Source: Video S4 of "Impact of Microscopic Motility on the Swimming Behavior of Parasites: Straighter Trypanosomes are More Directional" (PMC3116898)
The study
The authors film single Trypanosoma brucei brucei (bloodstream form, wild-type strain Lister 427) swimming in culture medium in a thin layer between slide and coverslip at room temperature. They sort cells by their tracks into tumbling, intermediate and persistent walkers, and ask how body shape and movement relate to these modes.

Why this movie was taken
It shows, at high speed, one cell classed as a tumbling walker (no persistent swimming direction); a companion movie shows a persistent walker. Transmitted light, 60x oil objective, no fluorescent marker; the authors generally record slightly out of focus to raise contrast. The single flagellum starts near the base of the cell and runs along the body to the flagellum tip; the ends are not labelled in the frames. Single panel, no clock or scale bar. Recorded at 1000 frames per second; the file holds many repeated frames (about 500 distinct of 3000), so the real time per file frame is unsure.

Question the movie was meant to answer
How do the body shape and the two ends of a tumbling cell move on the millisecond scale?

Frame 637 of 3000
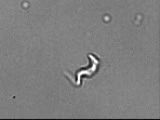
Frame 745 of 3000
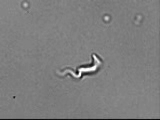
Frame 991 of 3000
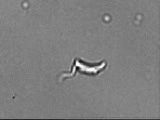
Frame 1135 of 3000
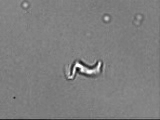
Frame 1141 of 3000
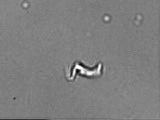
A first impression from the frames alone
The junction bend changes sign far less often than the flagellum beats: repeated phase slip within one flagellum. Seen: the distal flagellum makes about 13 tip-to-base cycles, each adding one bend of each sense, but the junction bend changes sense only about four times (near 1375-1441, 1669-1711, 2170-2400 and 2740-2850). One sense is held from frame 1 to about 1375, then the senses alternate with unequal dwell times. Inference: the body wave is not a delayed copy of the distal wave. Most bend pairs are lost at the junction, so the flagellum seems split into a fast distal oscillator and a slow, irregular proximal one, loosely like frequency division. The limb's side relative to the body switches with the junction bend, so the slow rhythm may set steering. The background does not mention this, and an average beat frequency would hide it.

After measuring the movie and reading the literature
Fast flagellar waves fade at trypanosome's body
In two of two filmed trypanosomes, one tumbling and one swimming steadily, the free flagellum flips its bend many times while most of the body changes its bend only a few times; in the tumbling cell each beat shrinks to about a third on reaching the body, and what drives the slow body bend was not tested.

A trypanosome swims with one flagellum whose wave starts at the free tip and runs back along the body. The first reader saw many bends at the tip but few switches where the thin limb meets the thick body, and suggested phase slip between a fast distal and a slow proximal oscillator. What cannot be tested here: the cause of the loss, steering, and whether bends vanish or merely leave the image plane.

The count is right. I traced the centreline in every decoded frame and plotted curvature along the cell against time. In this tumbling cell the distal flagellum makes about 15 beats. The junction changes sense four times at arc 29, and five to seven times at neighbouring positions or other thresholds. The number falls over several positions, with an unexplained noisy stretch at arc 20-22, and a little nearer the tip the 'held' early sense is briefly reversed.

The phase-slip reading is only partly supported. The beat-frequency curvature drops to about a third at the junction, beside a slow bend four to five times larger, so it rarely changes the sign. That residue is significantly coherent with the tip at arc 34-36, borderline at arc 26-32, and not detectable behind arc 24. The phase lag also stops growing near the junction. So the body does not simply carry a delayed copy of the tip wave, as the reader said, but strong damping explains most of it without a second oscillator.

What drives the slow bend is open. Regular rolling at the published 50 degrees per beat would give the right number of reversals, but a planar beat rolling that fast should put 87% of its power in side peaks; I measured 6-8%. Trapped tumblers also showed no dominant rotation. Large bends that survive and creep through the body fit the slanted kymograph bands better, though a non-planar beat could hide rolling.

The companion persistent walker shows the same contrast, so it is not a mark of tumbling: two of two cells. Tracing there is poorer, and its beat residue is not clean.

The source paper, all six figures viewed, reports slower motion at the base than the tip and a longer periodicity ascribed to repeated 'bend and release' of the body, but I found no curvature map or bend counts. Damping by the body with no confirmed frequency change is published (PMC3499580), as are beats that fail to travel down the body in T. vivax and a damped model. What remains new is a measured profile in one tumbling cell. An independent body rhythm is possible but unlikely.

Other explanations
1. Regular roll of a chiral body (about 15% as source of the slow bend). FOR: persistent cells roll 50 +/- 10 deg per beat (PMC3499580), giving about 4 flips in 15 beats, as counted; a toy model gives about 4; posterior edge-brightness asymmetry varies at 3-4 cycles and correlates 0.49-0.50 with junction curvature, though bending alone could do that. AGAINST: a planar beat rolling at 50 deg per beat should put 0.87 of band power in side peaks (0.62 at 40, 0.10 at 20); measured 0.06-0.08. A non-planar beat would escape this test. Centreline brightness gave no consistent roll signal; dwell times are irregular; PMC4180810 found no dominant rotation frequency in trapped tumblers.
2. Large tip bends that survive and creep through the body while others fade or merge (about 50%). FOR: slanted bands, tip-to-base phase gradient. AGAINST: a turning helix looks similar in 2D.
3. Partly independent oscillators, phase slip, frequency division (about 15%). FOR: no coherence behind arc 24, plateau in phase lag, irregular dwell. AGAINST: steep amplitude loss, borderline phase-steady residue at arc 26-36, published failure to find a frequency change. No fixed ratio speaks against strict frequency division.
4. Tracing, focus or codec artefact (under 5%): slow switches are plain by eye.

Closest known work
Nearest: PMC3499580 (opened in part): tip-to-base waves about 18 Hz, amplitude increasingly damped by the body, postulated frequency change not confirmed, roll once per 8 +/- 2 beats. Same damping; mainly persistent cells. Left as new: a position-by-position count and amplitude profile in one tumbling cell, with a rougher count in one persistent cell.
PMC4752354 (opened in part): T. vivax, beat frequency unchanged while the wave 'was not propagated along the cell body'; brief, in blood.
PMC12136433 (opened in part): anterior half a non-decaying wave, posterior half damped and non-planar; rotation 2.7 Hz, beat 20.5 Hz.
PMC4180810 (opened in part): beat 15-20 Hz; rotation about 1 Hz in trapped persistent cells, none dominant in tumblers.
PMC5308837 (opened in part): chirality and rotation of procyclic cells.
Rodriguez 2009 and Chang 2009: known only through citations, not opened.

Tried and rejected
Sign-change counts alone as proof of lower local frequency: rejected, since a small beat on a large offset is hidden. Regular roll as favoured source of the slow bend: dropped after the side-peak test. A claim that the beat clearly persists at the junction: narrowed to borderline. Two tracings of the persistent walker rejected; a third used, still failing in some frames, e.g. 1316. Centreline brightness as roll signal: inconsistent. Toy model illustrative, not fitted. Real-time frequencies not claimed.

